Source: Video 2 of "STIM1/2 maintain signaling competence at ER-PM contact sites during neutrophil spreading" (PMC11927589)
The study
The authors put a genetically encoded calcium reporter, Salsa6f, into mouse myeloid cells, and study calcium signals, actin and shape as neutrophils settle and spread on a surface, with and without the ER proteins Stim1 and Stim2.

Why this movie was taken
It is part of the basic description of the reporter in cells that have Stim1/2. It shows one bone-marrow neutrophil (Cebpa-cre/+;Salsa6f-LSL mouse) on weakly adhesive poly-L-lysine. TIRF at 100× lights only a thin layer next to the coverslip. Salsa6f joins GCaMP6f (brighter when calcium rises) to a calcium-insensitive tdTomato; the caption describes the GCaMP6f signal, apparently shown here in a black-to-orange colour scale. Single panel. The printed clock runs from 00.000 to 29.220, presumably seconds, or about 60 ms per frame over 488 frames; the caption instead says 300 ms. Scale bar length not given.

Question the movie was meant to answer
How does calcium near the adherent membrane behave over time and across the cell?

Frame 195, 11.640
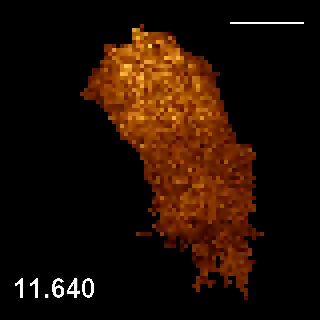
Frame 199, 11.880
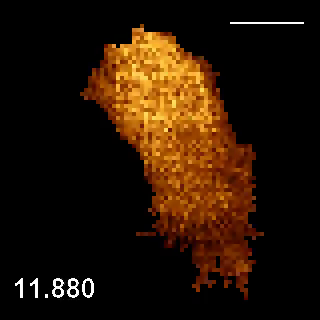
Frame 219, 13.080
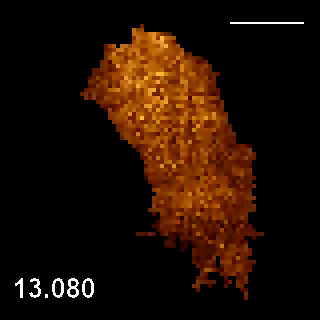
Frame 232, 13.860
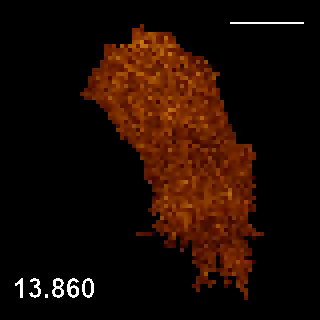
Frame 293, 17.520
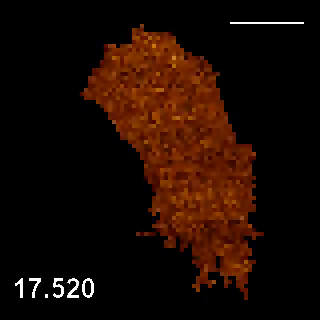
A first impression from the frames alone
The same small site starts transients two to four and an isolated local burst. GCaMP6f first lifts on the concave side of the broad end at 11.34-11.58, 21.66, 27.24 and 27.60-27.90 s, while the opposite side and mid-cell lag. Resting signal there is not clearly different from its surroundings, so a fixed contact difference explains it poorly. In other cells IP3-receptor release sites stay in place (PMC5702060). A lasting calcium-triggering site on one flank of a polarised neutrophil, on a coating with no specific integrin ligand, would be a new level of organisation. The recurrence is seen; the molecular identity (IP3-receptor cluster, Stim-Orai junction, mechanosensitive channel) is a guess.

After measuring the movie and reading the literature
Neutrophil calcium waves restart from one small area
In one mouse neutrophil, all four calcium waves that could be timed began on the same flank of the broad end, three of them within about a micrometre of each other, and two of the four were preceded by a small local burst there.

A neutrophil settling on poly-lysine fires repeated calcium waves, and the question was whether they begin at the same place. Two tests the claim needs cannot be run: other cells at this speed, and the tdTomato channel. Everything below is one cell and four timed waves.

The result against the strict claim comes first. The second wave, at 11.5 s, starts about 1.9 µm from the third and fourth, well beyond its simulated location error of 0.3 µm. The first wave is too weak to place firmly. An equally strong local rise at about 18.3–19 s lies some 3 µm away and led to no wave for more than two seconds. One fixed point is therefore not supported.

A preferred zone is. Each native pixel was timed against its own peak, so brighter contact could not pass for earlier onset. All four fitted origins lie on one flank of the broad end, with RMS scatter near 1 µm against 3 µm by chance (p=0.003). The probability ranges from 0.0025 to 0.051 with other thresholds and a stricter area. The site led the opposite side in four of four waves by 70–130 ms. Simulated waves started on the opposite side were recovered there, and a simultaneous rise gave almost no front. Fitted speeds of 27–38 µm/s match the paper's ~30 µm/s and the printed clock.

Two of the four waves were preceded by a small burst in the zone. At 27.24–27.36 s a spot about 3 µm wide rose to a fifth of wave height, while the opposite side showed no consistent rise, then largely faded before the last wave. A similar burst came just before the third. No such burst preceded the second.

The cause is untested here. A few neighbouring IP3-receptor sites firing puffs, some of which ignite waves, would explain it. In the paper's populations the PLC inhibitor suppresses transients, and transients continue in calcium-free medium and with one Orai inhibitor. Another Orai inhibitor shows a downward trend, and gadolinium and EGTA lower the response, so calcium entry may contribute. A deeper trigger surfacing here also remains possible.

The paper plots this cell as a kymograph and three traces of one wave, but in the passages read does not compare origins or mention the bursts. Immobile puff sites leading to waves are known in HEK and HeLa cells. What is left is a new case in one neutrophil.

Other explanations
1. Fixed gain or contact difference. Against: each pixel is timed on its own peak; a simulated simultaneous rise gave slopes of 0.002–0.02 frames/px against 0.12–0.17 measured; resting signal ordinary. ~3%.

2. Fit geometry pulling origins together. Against: waves simulated at five other origins came back within ~1.5 px, 4 px at the tip; with each event's own gain map a start on the opposite side is recovered there in all four. ~2%.

3. Chance over few waves. p from 0.0025 to 0.051 depending on threshold and area; the null assumes any point is equally likely. ~5%.

4. Focus or membrane movement. A ~30 µm/s front and a 0.2 s burst argue against it. The needed test, a matching tdTomato channel, cannot be run on this movie. ~3%.

5. Recurrent local calcium entry (Stim–Orai or mechanosensitive). Transients continuing in 0 Ca2+ and with CM4620 argue against it; GSK-7975a trend, Gd3+ and EGTA leave room. ~12%.

6. Deep or perinuclear trigger surfacing here first, or local IP3 production. Not excluded: TIRF shows one plane. ~20%, overlapping with the main reading.

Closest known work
Nearest opened paper: PMC5702060. HEK and HeLa cells in TIRF; IP3-evoked puffs recur at immobile sites for many minutes and lead to waves. Same: recurring local sites, puff before wave. Differs: stimulated non-immune cells with ~65 sites per cell.

PMC8302619 (opened): KRAP licenses a few IP3-receptor clusters under the membrane; notes acinar-cell signals start at the apical pole. Same: fixed start region in a polarised cell. Differs: cell type.

PMC5747518 (opened): Salsa6f T cells have ~2 µm², ~2 s local 'sparkles' and global transients; no shared wave origin in the passages read.

PMC6471475 (opened): neutrophil spreading review; no recurring wave origin in the passages read.

PMC5686115 (abstract): signals start at immobile IP3 receptors by ER–plasma-membrane junctions. PMC4300085 (search result): model of abortive and propagating waves.

Older neutrophil puff and wave papers (Hallett, Petty) are recalled only; searches did not find them.

Left as new: repeated spontaneous waves from a shared zone in one neutrophil.

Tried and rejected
Early-signal centroids were rejected as the main test because they drift to the middle of the responding area. Search hits at window edges (f462) are wave onsets, not puffs. I first set aside the f308–322 rise as a slow broad bump; the two-frame search shows local peaks up to 54 near (11,31), so it now counts against a single site. The claim that the zone is proven as one point was dropped. The 300 ms interval was rejected: it would give ~6 µm/s against the paper's ~30 µm/s and the 30 s kymograph axis. Front or rear cannot be assigned: the mask is fixed and there is no polarity marker.

